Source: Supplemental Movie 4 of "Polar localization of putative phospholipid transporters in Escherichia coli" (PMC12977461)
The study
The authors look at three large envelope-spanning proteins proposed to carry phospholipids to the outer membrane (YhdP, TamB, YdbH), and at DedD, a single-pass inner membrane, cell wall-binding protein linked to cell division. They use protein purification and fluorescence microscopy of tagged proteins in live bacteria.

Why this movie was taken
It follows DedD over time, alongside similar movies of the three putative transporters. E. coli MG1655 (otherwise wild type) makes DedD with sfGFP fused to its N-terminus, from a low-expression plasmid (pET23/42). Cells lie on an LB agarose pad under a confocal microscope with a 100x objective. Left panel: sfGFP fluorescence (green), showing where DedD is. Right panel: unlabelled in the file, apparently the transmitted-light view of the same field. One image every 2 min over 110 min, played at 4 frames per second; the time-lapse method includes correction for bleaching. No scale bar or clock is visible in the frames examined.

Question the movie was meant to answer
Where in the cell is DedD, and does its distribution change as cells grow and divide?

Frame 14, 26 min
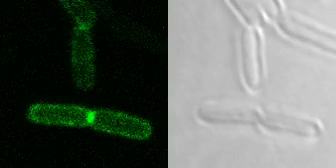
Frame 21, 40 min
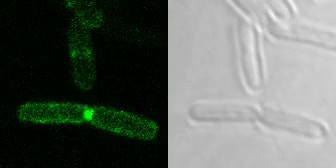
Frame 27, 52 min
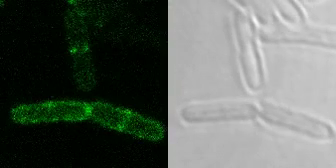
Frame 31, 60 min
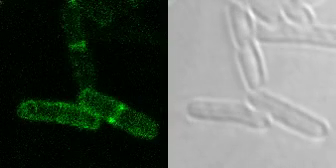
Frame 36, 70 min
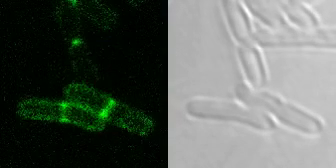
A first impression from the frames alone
DedD forms a midcell ring well before any visible constriction. Seen: in the upper daughter a one-sided spot appears at about 36 min and paired spots at 38 min, while a clear notch is noted only at about 56-58 min. The left-hand lower daughter repeats the order (patch 62-64 min, paired spots 66 min, clear notch by about 80 min). Known: SPOR domains bind denuded glycans, and DedD's transmembrane region also helps recruit it. Inference: DedD may mark a site before bulk septal wall splitting, recruited by its membrane partners or by limited wall trimming too small to see. That would place DedD earlier than a simple 'binds the septal wall once it is cut' model. A subtle waist may precede the clear notch, so the lag is an upper estimate.

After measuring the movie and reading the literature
Division protein arrives before the visible pinch
In 3 of 3 dividing E. coli cells in one movie, the cell-wall-binding protein DedD gathered in a ring at mid-cell about 12-16 minutes before a pinch was obvious by eye, but the ring's own outline hinted at narrowing within about 0-8 minutes, so most of that lead may be a limit of what the eye can see.

The tests that would decide this were not possible or not run: there is no second DedD movie, no separate envelope marker, no native-level fusion and no off-band null for my width measure. What follows concerns three cells in one field.

DedD is an inner-membrane protein whose outer end, a SPOR domain, grips cell-wall strands stripped of their side peptides. Such strands are made when the dividing wall is cut, so a simple view has DedD arriving once the septum is being split. The first reader saw a DedD ring well before a visible pinch.

The order of events is there in 3 of 3 new divisions: the upper daughter, the left lower daughter and a right lower daughter the reader had not used. Mid-cell green passes 1.6 times the flanks at frames 19, 26 and 33. A pinch I could call by eye, unblinded, comes at about frames 26-28, 34-36 and 40-42, some 12-16 min later. Sampled frames of the three other proteins show no early ring.

The lag seems shorter when the green outline is measured. In the upper cell it is 1.6 px narrower than its flanks (cell about 22 px) at frames 19-21. In the left cell the free edge is indented by 0.70±0.08 px at frames 34-37, against -0.19±0.08 before. The right cell stays at full width for frames 26-28 and is only slightly narrower at frames 29-30, after which a neighbour overlaps. That gives about 0 min in one cell and 2-8 min in two.

Some measures go the other way. In the upper cell the spot separation and the transmitted-light halo are unchanged at frames 19-21, and weak enrichment precedes any narrowing. A hinge fit puts narrowing in the right cell 26 min after onset, although a curved course starting earlier fits it better. The edge shifts in the upper and right cells are mainly one-sided.

I therefore accept the sequence as seen by eye, and doubt 'well before constriction'. I favour arrival near constriction onset (about 55%) over true pre-constriction recruitment (about 33%). Nothing here separates membrane partners from early wall trimming: cause and mechanism are untested.

The source paper says DedD is at septa during division and leaves as daughters split. Fig. 2A and Fig. S9, which shows this movie every 8 min, carry no arrival timing. The idea is in print: PMC7642682 reports that DedD's SPOR domain can form rings without constriction and that the transmembrane region helps recruit DedD. FtsN arrives at about constriction onset. Only a per-cell lag for full-length DedD would be new, and three primary DedD papers could not be opened.

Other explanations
1. True pre-constriction recruitment of full-length DedD. For: right cell frames 26-28; upper cell's weak early enrichment and unchanged spot separation; PMC7642682 states that DedD's SPOR domain can form rings without constriction and that transmembrane mutations abolish recruitment of SPOR-less DedD. Against: outline narrowing suggested within 0-8 min in 3 of 3 cells, with a band fainter than its later peak. Membrane partner or early wall trimming: neither tested here. About 33%.
2. Plasmid-borne sfGFP-DedD comes in early because of extra copies. For: the movie uses plasmid DedD in cells with native DedD. Against: the vector is described as low, near-native expression; DedD level not shown in what I read. Untested. About 8%.
3. Bleach correction, focus or drift. Histogram matching acts on the whole frame and should not make a local band (inference); the band persists and follows the growing cell. About 4%.
4. Bias of the outline measure by the bright band, which would make the early narrowing false and favour rival 1. Against: no narrowing in the right cell at ratio 1.6-2.3. For: in the upper cell, outline and spot separation disagree in frames 19-21, and its flanks are dim. No off-band null was run.

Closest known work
Nearest opened: PMC7642682 (passages). It states that, unlike those of FtsN and RlpA, the SPOR domains of DamX and DedD form ring-like structures in the absence of constriction (citing Gerding 2009), that SPOR proteins may bind structures present before septum synthesis, and that mutations in the transmembrane region abolish recruitment of SPOR-less DedD. Same: DedD rings without constriction, and both proposed routes. Left as new: only a per-cell time lag for full-length DedD against width, in 3 cells, and that lag is uncertain.
PMC9426451 (passages): single-cell FtsN timing; starts at about constriction onset. Same kind of measurement, other protein.
PMC6269477 (passages): FtsN at preseptal sites. Other protein.
PMC9519445 (passages): FtsN and DedD named as probable links between processed glycans and the Z ring; no DedD timing in the passages read.
PMC2786604 (Gerding 2009), PMC2798263 (Arends 2010), PMC6436348 (Liu 2019): tried, not in the open collection. They may contain the full-length result.

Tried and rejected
Hinge fits for the onset of DedD and of narrowing: unstable (lags 1, 26, 4 min), reported but not used for the lag. Curved fits: informative for at most 1 of 3 cells; two ran to the search limit. Flank-minus-band width in the lower cells after frame 30-31: contaminated by the overlapping neighbour, so only the left cell's free edge was kept. Halo ridge in the lower cells: outliers. Spot separation frame by frame: jumps when one spot dominates (upper frame 22, left frames 41-42), so only medians are quoted. Repeated frames: none seen in frame differences.

